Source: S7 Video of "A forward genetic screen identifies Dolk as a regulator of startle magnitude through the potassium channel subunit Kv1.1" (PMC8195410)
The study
The authors screened zebrafish larvae for mutations affecting the acoustic startle response, and ask where in the nervous system the affected genes act. One of the genes is kcna1a, which encodes the potassium channel subunit Kv1.1.

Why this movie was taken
To look at movement without brain input to the body. A 5 dpf kcna1a mutant larva was anaesthetised and cut posterior to the brain, through the spinal cord and musculature into the yolk; some yolk was left intact. The head is held in agarose and the tail is free. After recovery without anaesthetic, spontaneous movement was filmed; no stimulus is given. Single panel, greyscale, no fluorescent marker; label 'kcna1a mutant spinalized'. Spontaneous movement was recorded at 125 frames per second (8 ms per frame); playback is slowed 50x. Two separate episodes are joined, and the printed clock (ms) refers to each episode separately, so it should restart. No scale bar is given.

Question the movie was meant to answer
What spontaneous movements, if any, does the body of a kcna1a mutant larva make when its spinal cord is cut off from the brain?

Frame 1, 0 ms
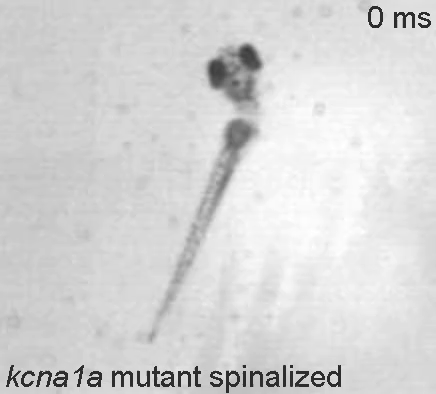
The spinal cord and trunk muscle of this larva are at rest: the tail lies nearly straight from behind the cut to its tip, with no bend to suggest that one side is contracting more than the other. A single frame cannot exclude weak or balanced muscle tone. A pale gap separates the head, with its two pigmented eyes, from the darker stump of yolk and anterior trunk, which fits a cut through cord and muscle with some yolk left behind.

In intact larvae, hindbrain and midbrain neurons, including the Mauthner cells that trigger fast startles, send axons down the cord. There they recruit excitatory interneurons and motor neurons, while crossing inhibitory interneurons silence the opposite side, so the segmental muscles bend the body left and right in turn. Kv1.1 normally opens near threshold and limits repetitive firing, so its loss should make neurons that rely on it more excitable.

The cut removes descending commands but should spare local spinal circuits, trunk sensory neurons, motor axons and muscle. Any active bending behind it would therefore have to start in the body itself. Movement would point to excitability outside the brain, though without a spinalized sibling here, it could not be pinned on the mutation alone.

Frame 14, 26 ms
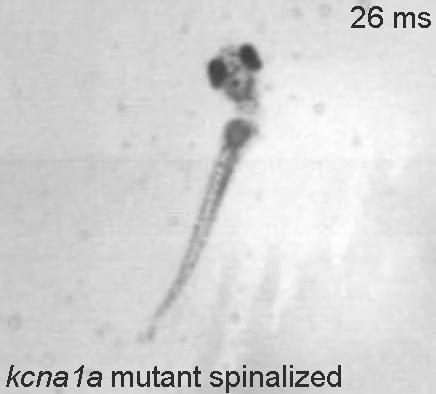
The body behind the cut is now moving on its own. The rear tail bends weakly to one side by 10 ms, to the other by 14 ms, more sharply to the first side by 18 ms, to the second again by 22 ms, and is returning by 26 ms, so the two sides alternate from the start. The head stays still, and the growing, reversing bends argue against passive drift. At 26 ms the tip still curves opposite to the tail just in front of it, as expected if bending travels tailward.

Local spinal circuits are probably driving left and right muscle in alternation, with crossing inhibition still working at least in part. Independent hyperexcitability of motor axons or muscle would more likely give uncoordinated twitches, though these frames record no neural activity. Lost Kv1.1 may lower the threshold for such bouts, but injury discharge from cut axons could also start one.

A cycle takes four to five frames. The printed clock would make that 8-9 ms, unusually fast for larval swimming; the stated 8 ms frame interval gives about 32-36 ms, close to the roughly 33 ms of a normal scoot by an intact kcna1a mutant in another movie of this study, so the stated interval is probably right.

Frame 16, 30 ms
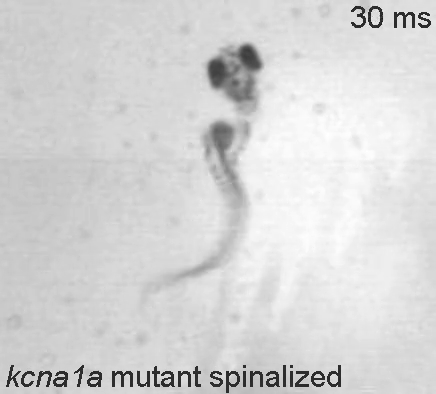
The isolated body escalates from weak undulation to a powerful bend toward one side. The curve starts in the rear tail at 28 ms; by 30 ms muscle along much of the trunk has bent the body into a deep C, while the tip trails the opposite way, probably from water drag or later activation. The stump also swings sideways and seems to roll, showing the yolk beside the trunk, while the head stays still, so the force comes from the body itself.

Spinal circuits probably recruited many motor neurons on one side almost together, perhaps including the primary motor neurons that drive fast muscle. In intact larvae, bends this large usually follow hindbrain escape commands. Here, loss of Kv1.1 may let spinal neurons fire repetitively, although discharge in cut descending axons, including Mauthner axons, could also recruit them.

Escape bends typically need several milliseconds to develop, so this change favours the stated 8 ms frame interval over the printed 2 ms.

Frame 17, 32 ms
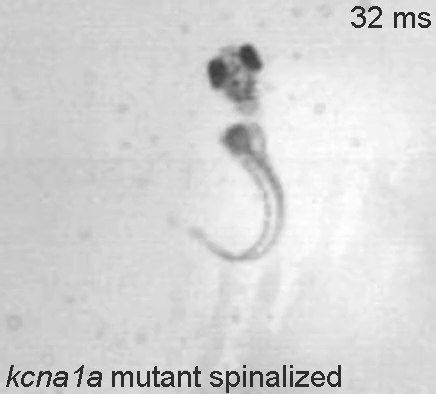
The isolated body keeps driving the same one-sided contraction, and the C closes further: the trunk and tail turn through roughly 160°, up from about 90° one frame earlier, so the tail now points back toward the head. The tip, which had trailed the opposite way, has joined the bend, as expected if it lagged through drag or later activation. The stump swings back and turns as the tail sweeps round, while the held head stays still.

Motor neurons on the contracting side are probably still firing along many segments, with crossing inhibition keeping the other side relaxed; strong firing on both sides would stiffen the body. Without Kv1.1, spinal neurons may repolarize less well and prolong such a burst, but muscle force outlasts its motor spikes and momentum carries the tail, so the extra bending need not mean continued firing.

The pale stripe now visible along the trunk suggests the body has rolled, so part of this curvature could be dorsoventral.

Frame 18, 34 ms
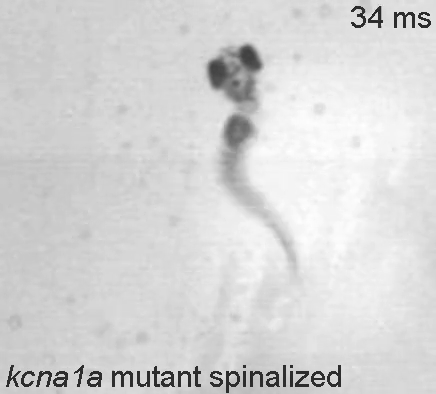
The isolated body has switched sides: the deep C has opened, and the trunk just behind the stump now bends the opposite way, while the rear tail still curves in the old direction. This S shape fits a counterbend that starts at the front and travels tailward, although drag on the tail could add to the lag. Elastic recoil could help open the C, but the front trunk has gone past straight, so muscle on the other side is probably contracting.

Spinal circuits without brain input therefore probably still generate alternation after a very strong bend, with crossing inhibition or rebound firing ending one side's burst as the other begins. This quick release weakens my earlier suggestion that loss of Kv1.1 prolonged the burst; repeated, exaggerated bursts remain possible. The pale stripe is gone and the yolk lies more in line with the trunk, so the body has probably rolled back. So large a reversal again favours 8 ms per frame.

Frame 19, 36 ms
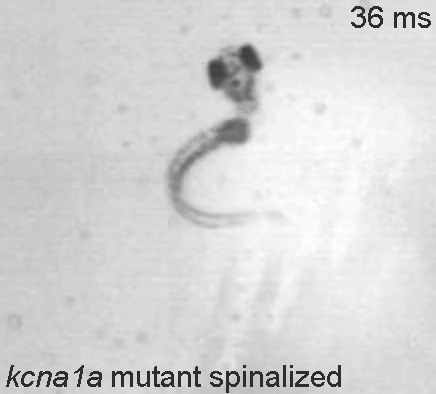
The isolated body completes its counterbend. The opposite-side curve that had reached only the front trunk at 34 ms now includes the rear tail, giving a deep C that turns through roughly 150°, nearly as much as the first. The body behind the cut rolls again, showing a pale stripe between two darker ones along the trunk, so the true side-to-side angle is uncertain. The head stays still.

Elastic recoil cannot account for a bend this far past straight, so muscle on the second side is almost certainly contracting strongly. Spinal circuits probably passed a near-maximal burst across the midline, then recruited motor neurons tailward. In intact escapes, the counterbend is often smaller than the first bend; two similar bends would fit overexcitable circuits on both sides, as loss of Kv1.1 might cause. Discharge in a cut Mauthner axon on one side could start the sequence but would not easily explain both bends alone.

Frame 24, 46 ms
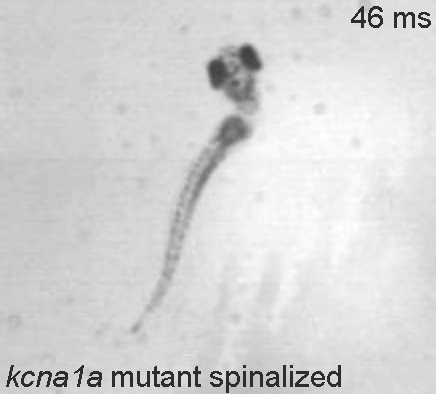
The isolated body comes out of its counterbend without making another strong bend. The C opens gradually from 38 ms and still turns through about 45° at 44 ms, whereas the first C opened and began reversing within one frame. As the C starts to open at 38 ms, the tip trails in the old direction, as expected from drag.

The motor burst on the second side is probably fading, with muscle relaxation and elastic recoil doing much of the straightening. Lingering contraction on that side, as loss of Kv1.1 could cause, might also slow it.

At 46 ms the rear tail curves gently the other way while the front trunk keeps some of the counterbend. The earlier reversal began in the front trunk; this one appears at the rear, so it could be momentum or a weak local contraction rather than a new tailward wave. This sequence therefore looks more like two strong, alternating bursts than sustained large-amplitude swimming, though the episode may continue.

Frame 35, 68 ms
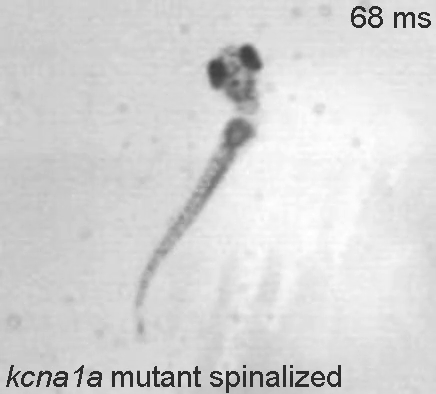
The isolated body has settled into weak, rhythmic undulation. The rear tail bends to alternating sides, reversing about every two frames through more than two cycles, while the front trunk sways only slightly and the head stays still. The last bends are about as large as the first. Passive ringing should fade quickly in water, so left and right muscle is probably being driven in turn. My earlier reading of the 46 ms rear-tail bend as perhaps just momentum now looks less likely: it was probably the first beat of this rhythm.

Spinal rhythm circuits therefore probably keep running after the strong bursts, with fewer motor neurons recruited. In intact larvae, small bends confined to the rear tail are typical of slow swimming. Loss of Kv1.1 may help sustain this drive, though cut-axon discharge remains possible. A cycle takes four to five frames, roughly 25–30 Hz at 8 ms per frame, which suits slow swimming better than the 100–125 Hz the printed clock implies.

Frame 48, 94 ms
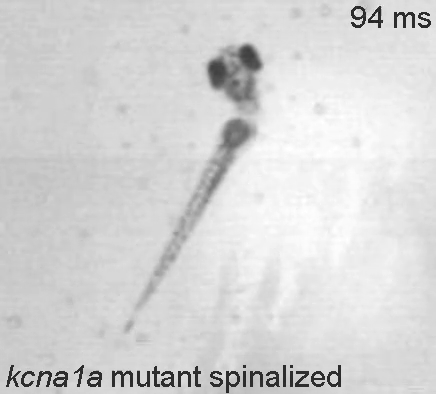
The isolated body ends its bout and returns to rest. The rear tail reverses into a shallow bend by 72 ms, makes only a slight bend back at 80 ms and is nearly straight by 86 ms. It then stays still through 94 ms, in much the same posture as at the start.

Spinal rhythm drive has probably stopped, leaving drag to damp the last small bends, although weak motor firing could still contribute to them. This collapse within roughly one cycle strengthens the view that the steadier beats before it were actively driven.

The body therefore starts, alternates and stops a bout without the brain. Loss of Kv1.1 has not locked these circuits into continuous firing: other potassium channels probably still repolarize neurons. In Xenopus tadpoles, sodium-pump activity after intense swimming lowers spinal excitability for up to a minute and shortens the next bout (PMC4635428), but such a slow effect need not be what stops one brief bout here. Muscle exhaustion seems unlikely after so brief a bout. At 8 ms per frame it lasted about 0.3 s, plausible for a larval swim bout.

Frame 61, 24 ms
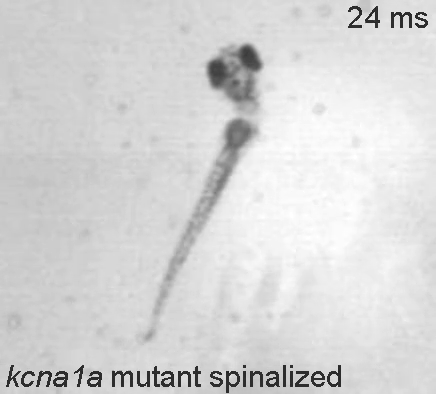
A second, separate episode begins here: the clock has restarted, and the isolated body again goes from rest to bending without a brain command or stimulus. The trunk and tail stay almost straight through 16 ms. By 20 ms the rear tail bends clearly to one side, and by 24 ms it has swung to the other, with its tip still hooked the opposite way, as drag or a tailward-travelling bend would produce. The front trunk moves little and the head stays still.

Spinal circuits are probably recruiting a few motor neurons to the rear muscle, first on one side and then on the other. The first episode also opened with weak rear-tail bends, so this onset may be repeatable. A second start from rest makes a one-off injury discharge less likely, although cut axons can fire repeatedly and the gap between episodes is unknown. Recurrent bouts would fit spinal neurons left easier to trigger by Kv1.1 loss, but a spinalized sibling is needed to test that.

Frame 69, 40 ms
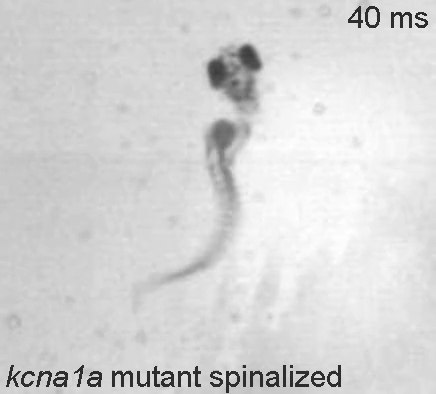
The isolated body repeats the sequence of the first episode: a weak rear-tail rhythm gives way abruptly to a powerful one-sided bend. The rear tail bends to one side at 30 ms, to the other at 34 ms and back at 38 ms, with little growth and an almost still front trunk. One frame later, trunk and tail have bent through about 80° toward the side of that last beat. The stump swings and rolls, exposing tissue beside the yolk, while the tip trails through drag or later activation.

Spinal circuits probably drive slow-swim motor neurons first, then suddenly recruit many more along that side, perhaps including primary motor neurons. The beats keep a roughly four-frame cycle, so recruitment jumps without a visible rise in frequency. Reduced restraint by Kv1.1 could let rhythmic excitation tip into such a burst, though a separate discharge in cut Mauthner axons could also arrive mid-rhythm. Its recurrence makes a chance injury discharge less likely, but does not show that the mutation causes it.

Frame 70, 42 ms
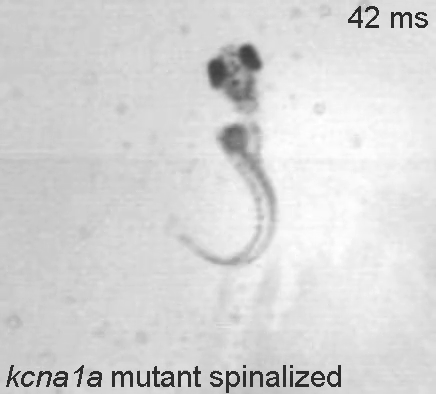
The isolated body drives its one-sided contraction to a near-maximal bend, as in the first episode. The curve deepens from about 80° to roughly 150° in one frame, close to the earlier step from 90° to 160°. The tip, which had been trailing, now follows the curve. The stump swings across as the tail sweeps round, while the held head stays still.

Motor neurons along many segments on the concave side probably fired almost together, with crossing inhibition limiting opposition, although muscle force and momentum may carry the bend after firing stops. Such similar growth suggests a repeatable motor burst rather than irregular twitching. It does not identify the trigger: circuits made more excitable by Kv1.1 loss could produce it, but so could discharge in a cut Mauthner axon, since one Mauthner spike can evoke a large bend in intact fish.

A pale stripe between darker ones and a beaded row, probably pigment cells, indicate another roll, perhaps from uneven dorsal and ventral contraction or the asymmetric yolk load. Some curvature may therefore be dorsoventral.

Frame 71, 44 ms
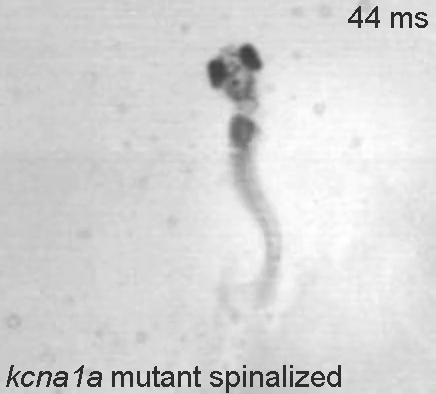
The isolated body switches sides, one frame after its deepest bend, just as it did in the first episode. The C has opened and the front trunk now curves the opposite way, while the rear tail keeps the old curve and is smeared by its fast sweep. Muscle on the second side is probably contracting in the front trunk first, with the tail following through later activation or drag; recoil alone should not carry the front trunk past straight. The stump swings back behind the head and the pale stripe disappears, so the body has probably rolled back.

Growth, peak and reversal have now taken the same number of frames in both episodes, so spinal circuits probably set the timing, ending one side's burst as the other begins. Discharge in a cut Mauthner axon could trigger the first bend, but the switch still needs local alternation. If loss of Kv1.1 contributes, it more likely strengthens or triggers these bursts than prolongs them.

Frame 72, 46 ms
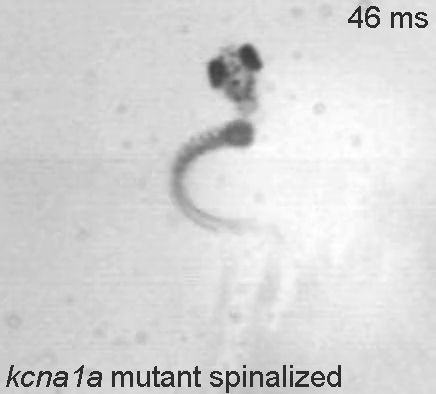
The isolated body completes a counterbend almost as deep as its first bend, as it did in the first episode. The opposite-side curve, confined to the front trunk one frame ago, now spans trunk and tail and turns through roughly 150°, while the faint tip still trails through drag or later activation. Muscle on the second side is almost certainly contracting strongly. The beaded row now on the outer edge of the front trunk suggests another roll, so some curvature may be dorsoventral.

The two deep bends peak two frames apart, matching the half-cycle of the earlier weak beats. Spinal circuits therefore probably keep the same rhythm while recruiting far more motor neurons on each side in turn, although sampling is coarse. Loss of Kv1.1 could boost that recruitment; separate discharges in cut axons on both sides would be less likely to repeat this timing. The freely swinging stump may exaggerate both bends, so comparison with intact larvae is imperfect.

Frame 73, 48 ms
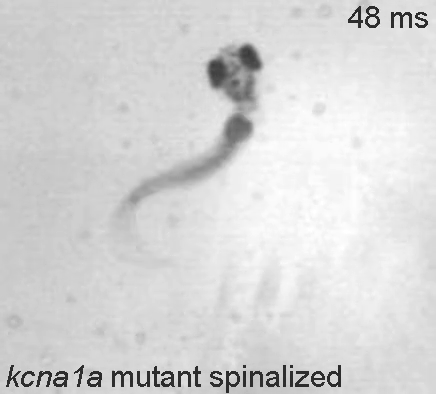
The isolated body now reverses for a second time, whereas in the first episode the counterbend only relaxed slowly. The front trunk has swung out of the C and curves back toward the side of the first bend, while the rear tail keeps the counterbend and blurs in its fast sweep. The beaded row has gone, so the body has probably rolled back.

Muscle on the first side is probably contracting again, front trunk first, with the tail following through later activation or drag. This front curve is modest, however, and recoil with the stump swinging back could contribute.

The front trunk last switched two frames ago, so spinal circuits are probably keeping their half-cycle through a third burst. The first episode's stop after two strong bends was therefore not a fixed limit. A single Mauthner discharge would explain this less well than local rhythmic drive, which loss of Kv1.1 may amplify, though repetitive firing in cut axons remains possible.

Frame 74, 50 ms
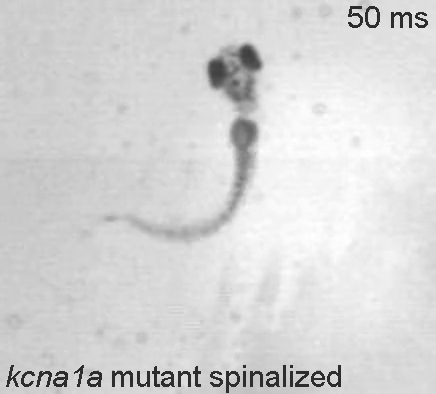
The isolated body carries its third bend into the tail, toward the side of the first. The curve that was modest and confined to the front trunk one frame ago now lies mostly in the mid and rear tail, turning it through about 100°, while the front trunk has nearly straightened. The tip flattens slightly, as drag would cause, and the head stays still.

The rear tail has swung from the opposite bend far past straight, so recoil alone, my alternative for the last frame, now looks unlikely. Muscle on the first side is probably contracting in a tailward sequence, helped by momentum. Spinal circuits therefore probably sustain at least three alternating bursts at about the same two-frame half-cycle. The bend is shallower than the previous two, near 150°, perhaps because fewer motor neurons fire, though it may not have peaked. Loss of Kv1.1 could prolong this strong phase by favouring repeated bursts, but repetitive discharge in cut axons could also feed it.

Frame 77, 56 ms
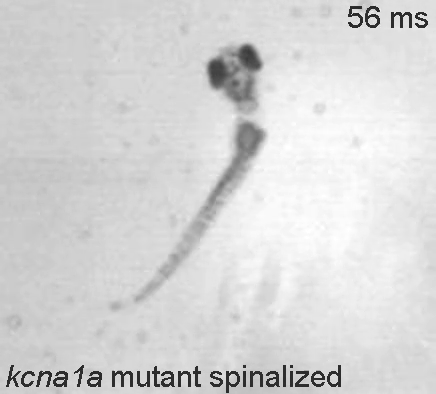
The isolated body lets its third bend run out along the tail without a strong fourth. The bend hardly deepens at 52 ms, but its sharpest part moves from the mid tail toward the rear, and the tip joins it. By 56 ms the trunk is almost straight, though still angled toward that side, with a slight curve left in the rear tail and the tip trailing through drag.

At the earlier half-cycle the front trunk should have switched sides again by about 50-52 ms; it straightens instead. Spinal circuits probably did not recruit enough motor neurons on the second side for another large burst, so muscle relaxation and recoil now straighten the body, as after the first episode's counterbend. Weak firing on either side could still shape this return.

The number of strong bends therefore varies, two then three, but the strong phase ends by itself. Loss of Kv1.1, if it contributes, does not lock these circuits into large bends; repetitive discharge in cut axons could also have faded.

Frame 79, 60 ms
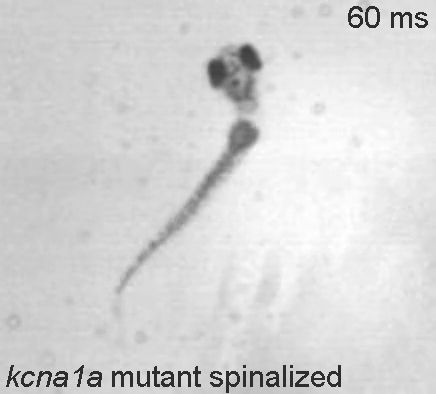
Spinal circuits have probably dropped back to weak beats in the rear tail, as they did after the strong bends in the first episode. By 58 ms the rear tail has passed straight and bends clearly toward the second side, by roughly 40-50°, while the front trunk stays nearly straight and the head is still. By 60 ms most of that bend has gone as the rear tail swings back, its tip trailing through drag.

A weak, local contraction on the second side probably produces this bend, so that side's drive may have been reduced and delayed rather than absent when no strong fourth bend appeared. Momentum from the straightening body could contribute, and one bend does not establish a rhythm; further beats of similar size would favour active drive. The narrower, darker trunk at 60 ms suggests the body is also rolling back.

Both episodes thus show strong recruitment giving way to small rear-tail movement, which Kv1.1 loss has not prevented.

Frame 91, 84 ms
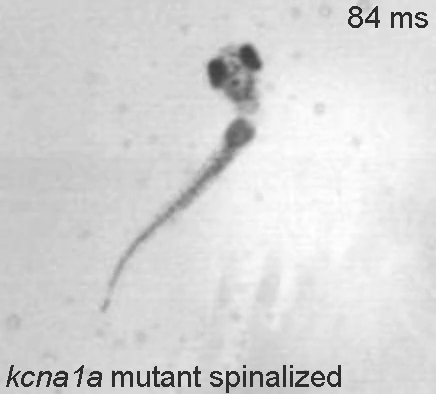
The isolated body has settled into the weak rear-tail rhythm again, as it did late in the first episode. The rear tail bends to alternating sides about every two frames through nearly three cycles, with the front trunk swaying slightly and the head still. The bends do not shrink steadily, so left and right muscle is probably driven in turn, supporting active drive over the momentum I considered at 60 ms. The last bend is a little shallower, with its tip lagging; it may be fading or caught mid-swing.

Spinal rhythm circuits probably keep a cycle near four frames (about 31 Hz at 8 ms) at onset, through the alternating strong bursts and now, while changing how many motor neurons they recruit. The exception is the handover out of the strong phase, when the second side took about six frames, from 46 to 58 ms, to bend again. In other work, spinalized zebrafish larvae have been made to swim with NMDA, which supplies missing excitation (PMC7995545). Here no drug is mentioned, so Kv1.1 loss may help local neurons sustain it, though cut-axon discharge could supply tonic drive.

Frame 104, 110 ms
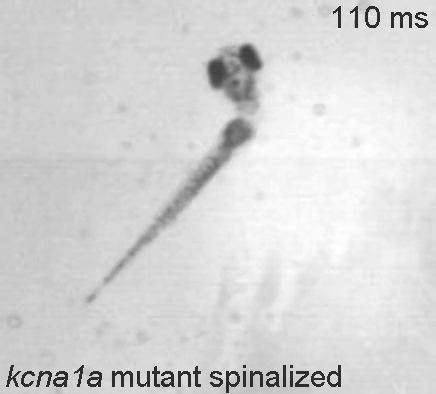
The isolated body winds down its second bout and comes to rest, again without a brain command. At 88 ms the rear tail is already swinging back toward the first side while the tip still holds the previous, second-side bend, and by 92 ms the newer bend has reached the tip, only about half as sharp as the beats before it. Later swings shrink further: a shallow bend to the second side by 96 ms, a slight flick back at 102 ms, then an almost straight tail through 110 ms. Bends to the same side now come five to six frames apart instead of about four.

Spinal rhythm drive probably slows and fades over one to two cycles, recruiting ever fewer motor neurons, while drag delays the thin tip and damps the last flicks. The straight tail rests about 17° off its direction at the start of this episode, with the trunk still looking narrower. The strong bends have therefore probably turned and rolled the free stump; lasting one-sided contraction should have left the body curved.

Spinal circuits can thus start, alternate, intensify and stop bouts behind the cut. At 8 ms per frame this bout lasted roughly 0.35 s, close to the first. This fits Kv1.1 loss raising excitability outside the brain, but without a spinalized sibling, injury discharge remains possible.

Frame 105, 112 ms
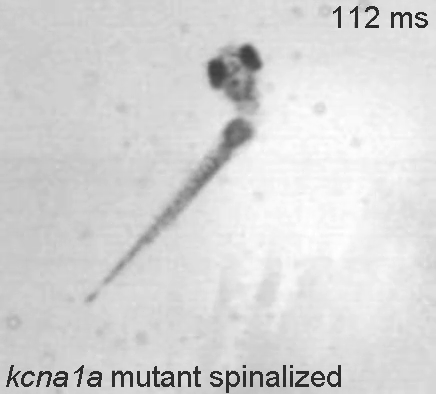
The isolated body stays at rest: trunk, tail and tip hold the same nearly straight posture as one frame ago, with no flick or new bend. The second bout has therefore ended rather than paused between beats, since the tail has now been almost straight for longer than the two-frame half-cycle of the rhythm.

Spinal circuits are probably no longer driving enough motor neurons to move the body, although stillness cannot exclude subthreshold activity or weak, balanced tone on both sides. Kv1.1 loss thus seems compatible with quiet periods between bouts, so if it contributes, it more likely makes bouts easier to trigger or stronger than keeps neurons firing continuously. One still frame adds nothing about what triggers the bouts, and cut-axon discharge remains possible.

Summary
Spinal interneurons, motor neurons and segmental muscle probably produced both bouts without brain commands. The first episode starts at rest (0 ms), then shows weak alternating tail bends (8-28 ms), a deep C (30-32 ms), front-first reversal (34 ms) and an almost equal counterbend (36 ms). Weak rear-tail beats follow the straightening and stop by about 86 ms. The second episode repeats this order: rest to 16 ms, weak beats (18-38 ms), deep bends at 40-42 and 46 ms, a shallower third (48-52 ms), more weak beats (58-84 ms) that slow and fade, then rest by about 110 ms.

Alternation suggests that crossing inhibition still works, while bend size probably reflects how many motor neurons are recruited. Kv1.1 normally limits repetitive firing, so its loss may make this recruitment easier to trigger or stronger, but does not prevent quiet periods. Times are the printed clock; at the stated 8 ms per frame, bouts last about 0.3 and 0.35 s and steady beats run at about 28-31 Hz. An intact mutant's scoot in another movie of this study beats at about 30 Hz, which supports the 8 ms interval.

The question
The severed body of this mutant makes spontaneous, organized bouts: weak alternating tail undulation, sudden deep C-bends to both sides, then weak undulation and rest. The movie shows this clearly. Rest at 0 ms, strong bends at 30-36 ms in the first episode and 40-50 ms in the second, weak beats at 46-68 and 58-84 ms respectively, and stillness at 94 and 112 ms are the key frames. The head stays still throughout.

It only partly shows where kcna1a acts. The deep bends resemble the exaggerated spontaneous movement of an intact kcna1a mutant in another movie of the study, so the body alone can make something similar. That fits excitability raised outside the brain, but with one larva, two selected episodes and no spinalized sibling, cut-axon discharge or normal spinal activity cannot be excluded. Bout frequency is unknown.

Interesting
Bend size jumps within one or two frames while the cycle stays near four frames, stretching only as the strong phase ends. In intact larvae, strong trunk bends usually accompany faster rhythms (PMC11407768), so Kv1.1 loss may uncouple motor recruitment from frequency. Confidence is moderate, because sampling is coarse. Film at 1000 frames per second, and record primary and secondary motor neurons in spinalized mutants and siblings.

The first strong bend goes to the same side in both episodes, and the number of strong bends varies (two, then three). An unevenly cut cord or a firing Mauthner axon stump could bias the side. In another movie of the study, a kcna1a mutant with ablated Mauthner cells still makes repeated deep bends after a sound, so repeated deep bends do not require these cells when the brain is attached. Confidence in a side bias is low with two events. Score many bouts and larvae, and ablate Mauthner cells days before cutting so that their axons degenerate.

The body rolls with deep bends, exposing a pale stripe or a beaded row, probably pigment cells, and ends the second bout resting about 17° off its starting direction. Uneven dorsal and ventral muscle drive could cause the roll, but so could the free stump or yolk. The intact mutant also rolls in its exaggerated movement, so a free stump is not required for rolling. The roll is fairly certain, its cause is not. Add a side camera, record dorsal and ventral muscle separately, and compare with the stump held.

